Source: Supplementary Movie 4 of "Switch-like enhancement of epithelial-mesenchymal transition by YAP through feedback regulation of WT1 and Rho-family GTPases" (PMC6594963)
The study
The authors grow sheets of MDCK (dog kidney epithelial) cells inside a stencil, lift the stencil so the sheet is free to expand, and test how the nanoscale texture of the surface under the cells affects the sheet and its edge. Textured surfaces are nanostructured ridge arrays (NRA: parallel ridges 800 nm wide, 800 nm apart and 800 nm high); flat surfaces of the same material are the control.

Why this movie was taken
To compare the surface texture with TGFβ, an established chemical inducer of epithelial-mesenchymal transition, given alone or together with the texture. Label-free transmitted-light time-lapse (the methods describe phase contrast), no fluorescent marker. Six panels: left column control, right column TGFβ (5 ng/mL in the methods); top row flat, middle and bottom rows two NRA examples. The sheet starts on the left of each panel, with cell-free surface on the right. The vertical dashed line probably marks the starting edge (not stated). Asterisks in some frames are not explained. Printed clock 1 to 15 h, 15 frames, so about 1 h apart. Scale bar 150 µm.

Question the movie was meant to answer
How do the sheet edge and the cells near it behave over time on each surface, with and without TGFβ?

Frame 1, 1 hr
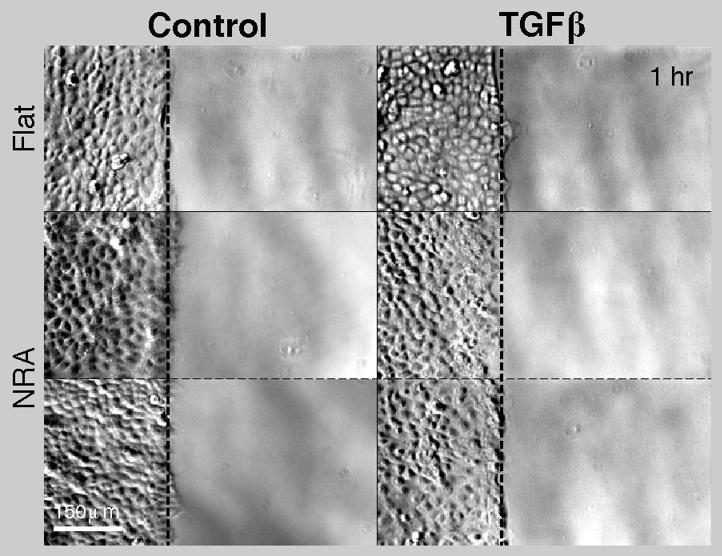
Each panel holds a sheet of MDCK kidney epithelial cells, tied to one another by E-cadherin junctions linked to their actomyosin and gripping the surface through integrin adhesions. In such sheets, losing the barrier at one side typically makes the border cells polarise: Rac-driven actin pushes lamellipodia onto free surface, and junctions transmit their pull to the followers, so the epithelium advances as a unit. The experiment tests how firmly that cohesion holds. Ridges can confine and align adhesions and actin bundles, whereas TGFβ acts through Smad signalling to induce transcription factors such as Snail, which repress E-cadherin, generally over many hours to days (in MDCK cells E-cadherin was reduced after 48 h of TGFβ1, PMC5015906). Either could loosen the edge, and the combination asks whether they add up.

At 1 h all six sheets are still confluent epithelia, with tightly packed cells and a nearly straight front at the presumed starting line, the imprint of the stencil. Migration has barely begun: border cells on flat with TGFβ extend a few rounded lamellipodium-like bulges, and a thin fringe already reaches up to about 30 µm past the line on both control ridge surfaces, while the TGFβ ridge sheets show none. No cell has separated from any sheet. The scattered bright, rounded cells on flat could be dividing or dying. Differences in cell contrast between panels may be partly optical, so they are not yet evidence of a treatment effect.

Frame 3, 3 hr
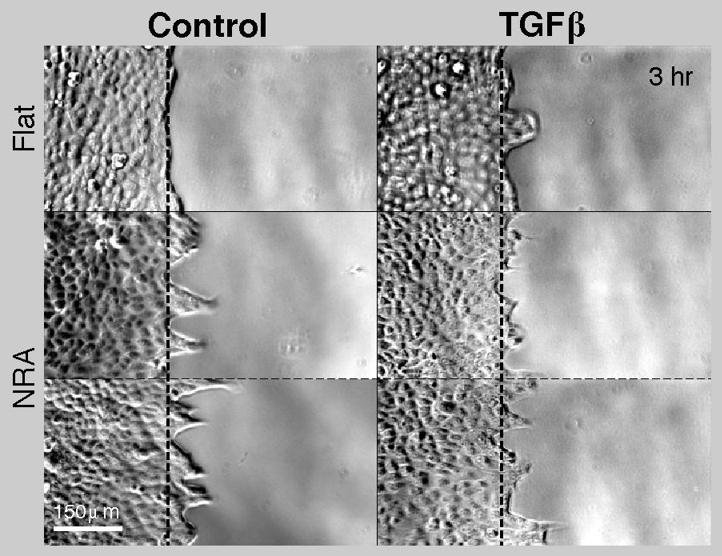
The ridges have turned a smooth epithelial front into a row of pointed protrusions, with or without TGFβ. Both control ridge sheets are already serrated at 2 h, and by 3 h their border cells taper into spikes, the longest reaching roughly 160 µm past the starting line. All the spikes point straight away from the sheet, so the ridges probably run that way and guide integrin adhesions and actin bundles along them, limiting sideways spreading; corneal epithelial cells on 800 nm ridges likewise put out finger-like protrusions aligned with the pattern, but fan-like ones on flat (PMC8046786). The smooth concave margins between spikes suggest edge cells pulled taut, perhaps by actomyosin cables.

The flat control front creeps forward by 20 µm or less over most of its length and by about 30 µm at one flank, unbroken, as expected when neighbours restrain one another. On flat with TGFβ, one earlier bulge has become a blunt lobe of about 80 µm, probably a collective finger led by a spread cell.

TGFβ does not yet add to the ridge effect: those spikes are mostly shorter than in controls. The response without TGFβ, by the 2 h frame, favours direct mechanical guidance over completed EMT. No cell has clearly detached.

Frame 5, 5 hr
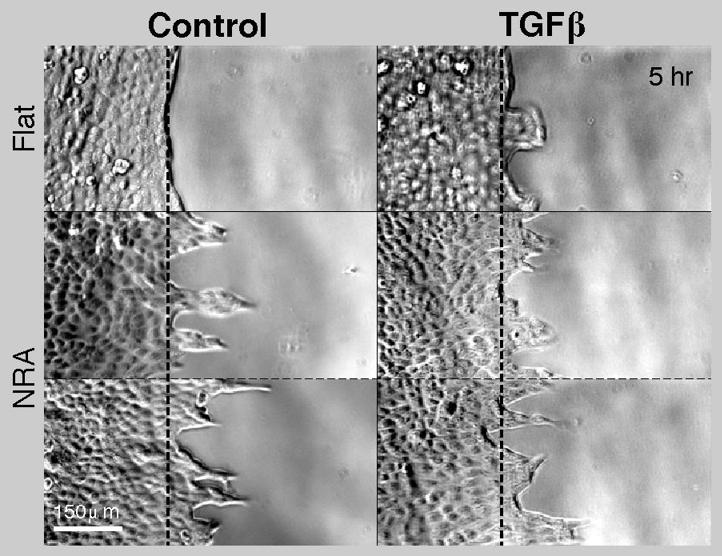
On ridges, leader cells are pulling files of neighbours into fingers, and the pull appears to reach back into the epithelium. In one control ridge sheet the middle projection grew from about 110 to 190 µm. It swelled into a spindle behind its tip while its neck narrowed, as if the leaders advance faster than followers refill the base. That neck is where E-cadherin junctions would be most strained, but it remains continuous with the sheet. Behind it, border cells look larger and less packed, consistent with stretching. In the other control, the longest spike grew mostly in the first hour and then nearly stalled near 220 µm, perhaps held back by its neighbours, while its shorter spikes kept lengthening to about 150–175 µm.

One TGFβ ridge sheet is catching up, with a slender spike near 170 µm and a broad multicellular finger near 195 µm. The other still lags, its longest projections about 130 µm. Ridges still dominate, since flat with TGFβ gains only a squarer lobe and a second bulge. In the flat control the middle of the front stays at the starting line while its flanks edge forward by 30–40 µm. Nothing has clearly detached.

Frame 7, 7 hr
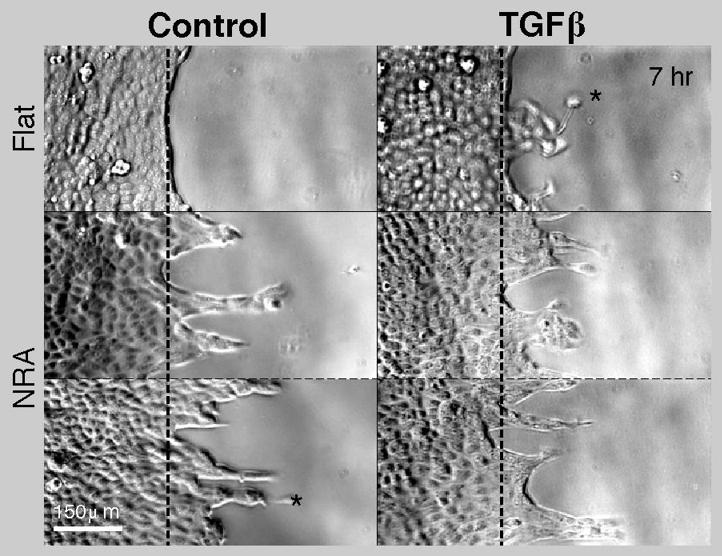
At the fingertips, individual cells are now straining the contacts that hold them to the epithelium. On flat with TGFβ, the blunt lobe sharpens, then resolves into narrow cells, and by 7 h a rounded cell or cell end sits on a thin stalk about 70 µm long, angled away from the finger. Its tether is probably a stretched tail or retraction fibre. The marked control ridge finger has sent a faint, slender extension straight ahead since 6 h, so TGFβ is not required for a tip cell to stretch out. Asterisks mark both cells, but neither shows a clear break.

Elsewhere, followers keep up: the strained neck in the middle control ridge finger has filled into a shaft of elongated cells, now about 265 µm long with a forked tip. With TGFβ on ridges, one projection has rounded into a cluster on a narrower base, while another multicellular finger reaches roughly 265 µm, matching controls.

The finger on flat with TGFβ, about 145 µm long at 6 h, cannot be credited to TGFβ by itself: in another movie from this study, a flat sheet with no listed treatment grew a multicellular finger of about 140 µm in 6 h. Here the flat control front stays intact, its middle still at the starting line and its flanks 45–50 µm ahead.

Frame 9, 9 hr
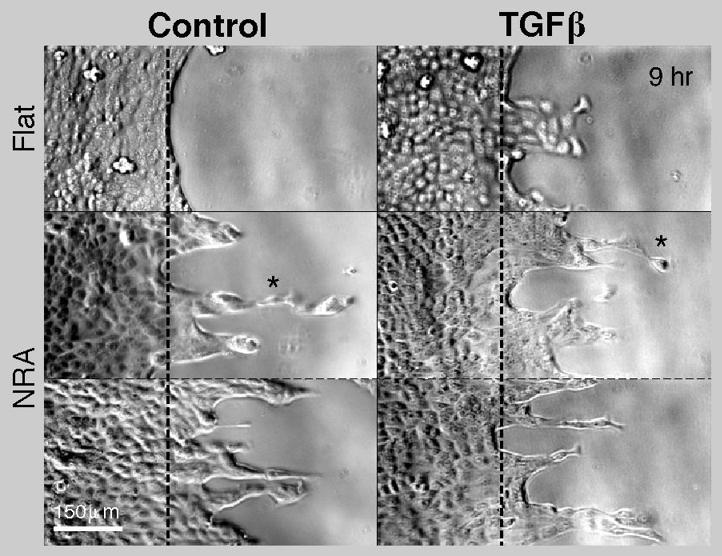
On ridges, the fingers are thinning into chains of single cells, so weak points between followers are now giving way as well as those at the tips. In the middle control finger, the leaders ran straight ahead at about 70 µm/h to roughly 400 µm, while the shaft filled at 7 h was drawn into separate spindle-shaped cells with barely visible links. Leader traction probably outpaces follower supply. With TGFβ on ridges, a rounded cell sits about 350 µm out on a long thin tether. In the same sheet a small cell that lay beside the former cluster at 8 h has moved about 70 µm farther out and shows no visible link, making it the best candidate yet for detachment, in a sheet exposed to both cues.

Cohesion can also recover: the stalked cell on flat with TGFβ was caught up by its broadening finger, now about 180–190 µm long. The marked control tip lost its extension, and its finger now appears joined to its neighbour, enclosing a gap. The flat control stays intact, its middle still at the starting line.

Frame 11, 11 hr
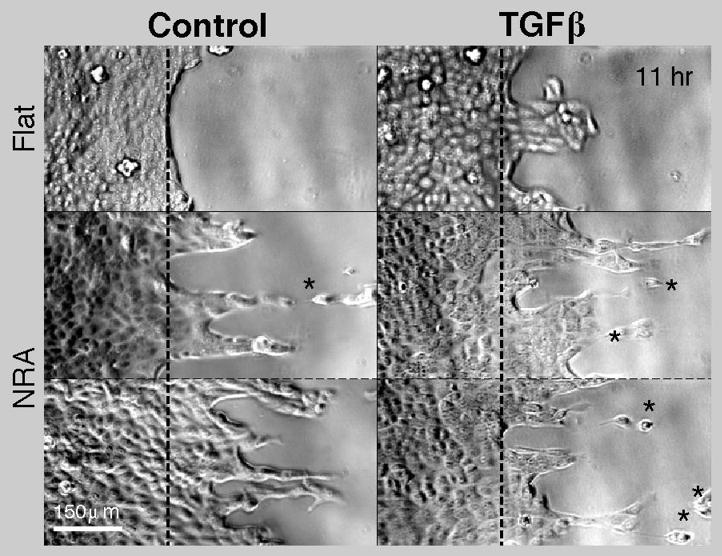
On ridges, cohesion is now failing outright, first where TGFβ is also present. By 10 h one slender TGFβ finger has broken, leaving a stub and two linked cells, and a cluster sits free near 385 µm ahead of a multicellular finger. In the other TGFβ example a rounded cell lies free near 290 µm, and the cell tethered at 9 h has probably reached the field's edge without its tether. By 11 h five asterisks mark such cells or small groups, although one still trails a hair-thin thread to its finger.

The ridges alone can also release cells. In the middle control finger the leaders were pulled out to a thin thread at 10 h, and by 11 h they are separated from the shaft by roughly 40 µm, probably because traction tore strained junctions that lagging followers could not relieve. In the other control the fingers stay attached, and the two that joined at 9 h remain cross-linked near their ends.

TGFβ thus appears to make ridge fingers break sooner and more often. Ten hours may allow Smad-driven junction weakening, but E-cadherin is not visible and there are only two examples per condition.

On flat with TGFβ, the finger thickens at about 200 µm without shedding cells. The flat control's middle stays put, but at one flank a lobe starts out, reaching about 75 µm.

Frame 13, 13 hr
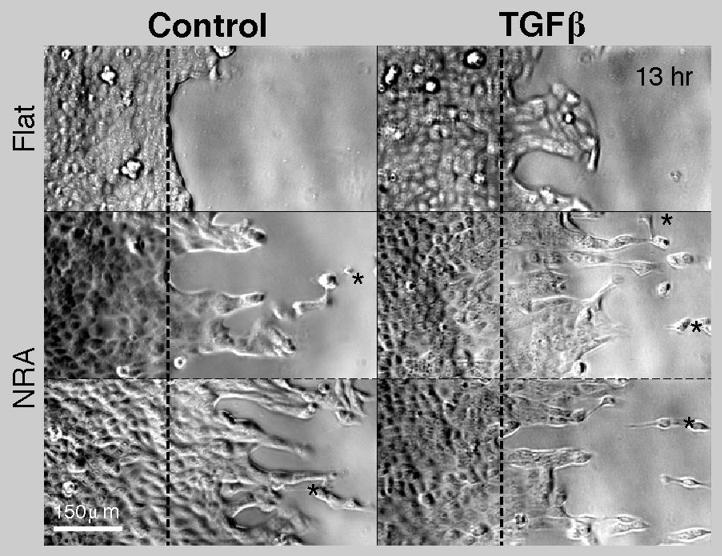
Free cells on ridges now migrate mostly along one axis, while the epithelium behind them advances as a sheet. With TGFβ, a separated pair ran straight ahead at about 50 µm/h, the rear cell trailing a long tail. Other free cells are spindle-shaped along the same axis, consistent with ridge-guided adhesions and actin giving each cell front-rear polarity without neighbours. In the other TGFβ example, several cells lie ahead of the fingers, yet the bay between fingers has largely filled, so junctions are lost selectively.

Release is messier without TGFβ. In the middle control finger, another cell left the shaft by 12 h. The foremost released cells have run to the edge of the field, so their path can no longer be followed. The members still in view partly round up and form a bent chain, whose rearmost cell is probably the one that just left the shaft, so separated cells can regain contact. In the second control example, the strand at the asterisk has broken behind an elongated file of cells, but the file still touches the tip of the neighbouring finger, so this release is only partial.

On flat with TGFβ, the finger widens and absorbs its side projection but remains near 200 µm, and a second finger beside it has grown about as long. The flat control advances only at its flanks, where one cohesive lobe now reaches about 110 µm.

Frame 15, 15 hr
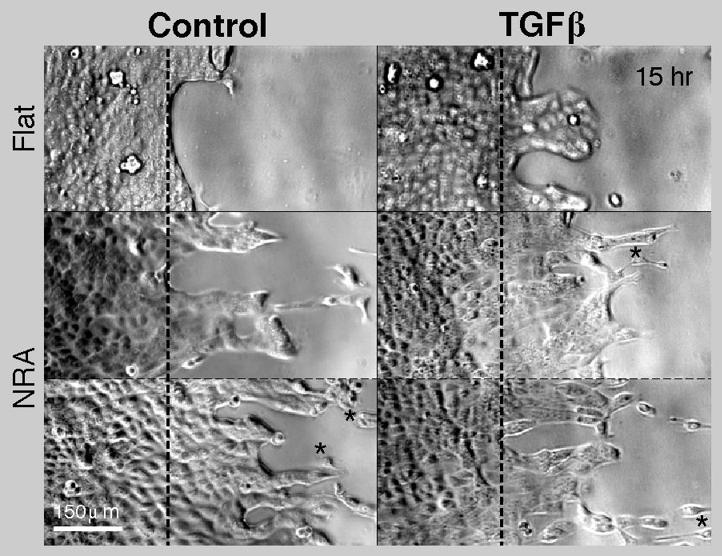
On flat with TGFβ, a cell is now released too. The narrow cell lining the finger's rim separates by 14 h, and by 15 h it is rounded and roughly 110 µm from that finger, though only about 50 µm from the second one. It has moved mostly parallel to the sheet's edge; without ridges, nothing fixes its direction. The finger itself stays broad and cohesive near 200 µm, so junctions have probably weakened only locally.

On ridges, shedding continues alongside repair. In the middle control, the released cells still in view straighten along the ridge axis again, one trailing a tail of about 100 µm, so their rounding at 13 h was a pause. Behind them, two fingers bridge sideways around a small gap, showing that followers can still join up. In the other control, a thin spike retracts by about 75 µm, leaving a small cell or fragment, and a cell at the front of the uppermost cluster comes away.

With TGFβ, two fingertips resolve into separate cells while the sheet advances, and several free cells leave the field. One instead drifts back about 25 µm by 14 h and is gone at 15 h, so it has probably rejoined a finger.

The flat control stays cohesive: one flank lobe has advanced roughly 130 µm while the middle of the front has not moved. Ridges therefore mainly direct and strain the edge, and TGFβ probably makes it yield more easily.

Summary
MDCK cells advance together because border-cell traction, from actin protrusion and integrin grip, is shared with followers through E-cadherin junctions. These molecules are inferred; the movie shows shape and movement only. At 1 h all six sheets are confluent with nearly straight fronts. By 2–3 h, ridges turn the edge into parallel spikes, with or without TGFβ, probably by aligning adhesions and actin. By 5–9 h, leaders draw neighbours into fingers that thin into chains, the longest control finger reaching about 400 µm. At 9–11 h cohesion fails: TGFβ ridge sheets shed their first cells by 9–10 h, and a control leader group is about 40 µm clear of its finger at 11 h. Most released cells keep to the ridge axis. From 13 to 15 h shedding continues, yet followers fill bays and bridge fingers, and some separated cells regain contact. On flat, the control stays intact, its middle fixed at the starting line while one flank lobe advances about 130 µm. Flat with TGFβ makes two broad fingers near 200 µm and sheds one cell at 14 h.

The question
The movie answers this partly. Flat control stays cohesive, flat with TGFβ forms blunt fingers and sheds late, and both ridge conditions form aligned fingers early (by 5 h) and release cells (from 9–10 h with TGFβ, 11 h without). Ridges alone are therefore sufficient for fingering and detachment, and they reshape the edge faster than this TGFβ dose on flat. The blunt fingers are not proof of a TGFβ effect, since a flat sheet with no listed treatment in another movie of the study grew one of about 140 µm in 6 h. On ridges TGFβ seems to bring release forward and make it more frequent, without carrying the sheet farther: mean advance by 15 h lies between the two ridge controls. With one flat and two ridge examples per treatment, and cells leaving the field, additivity is unproven. Without markers, the movie cannot show whether ridge-released cells underwent EMT or were mechanically torn free.

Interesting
First, the control ridge finger narrows and breaks along its shaft (9–11 h), behind a moving leader group. Junctions there may fail under tension rather than through an EMT programme. The break is clear, the cause a guess. E-cadherin tension sensors, traction microscopy and Snail reporters could separate the two.

Second, cohesion recovers: on flat with TGFβ a finger catches up its stalked cell (9 h), control ridge fingers bridge around a gap (14–15 h), and one free cell on ridges with TGFβ drifts back and probably rejoins (13–15 h). Cells may keep functional junctions, as in partial EMT. I am fairly sure of the bridging, less of its mechanism. Live E-cadherin imaging and calcium chelation would test it.

Third, the middle of the flat control front stays as a smooth concave arc at the starting line through 15 h while its flanks advance. A contractile actomyosin cable could restrain it, but poor local adhesion or slow migration is equally possible. Myosin imaging and laser cutting of the edge would distinguish these.

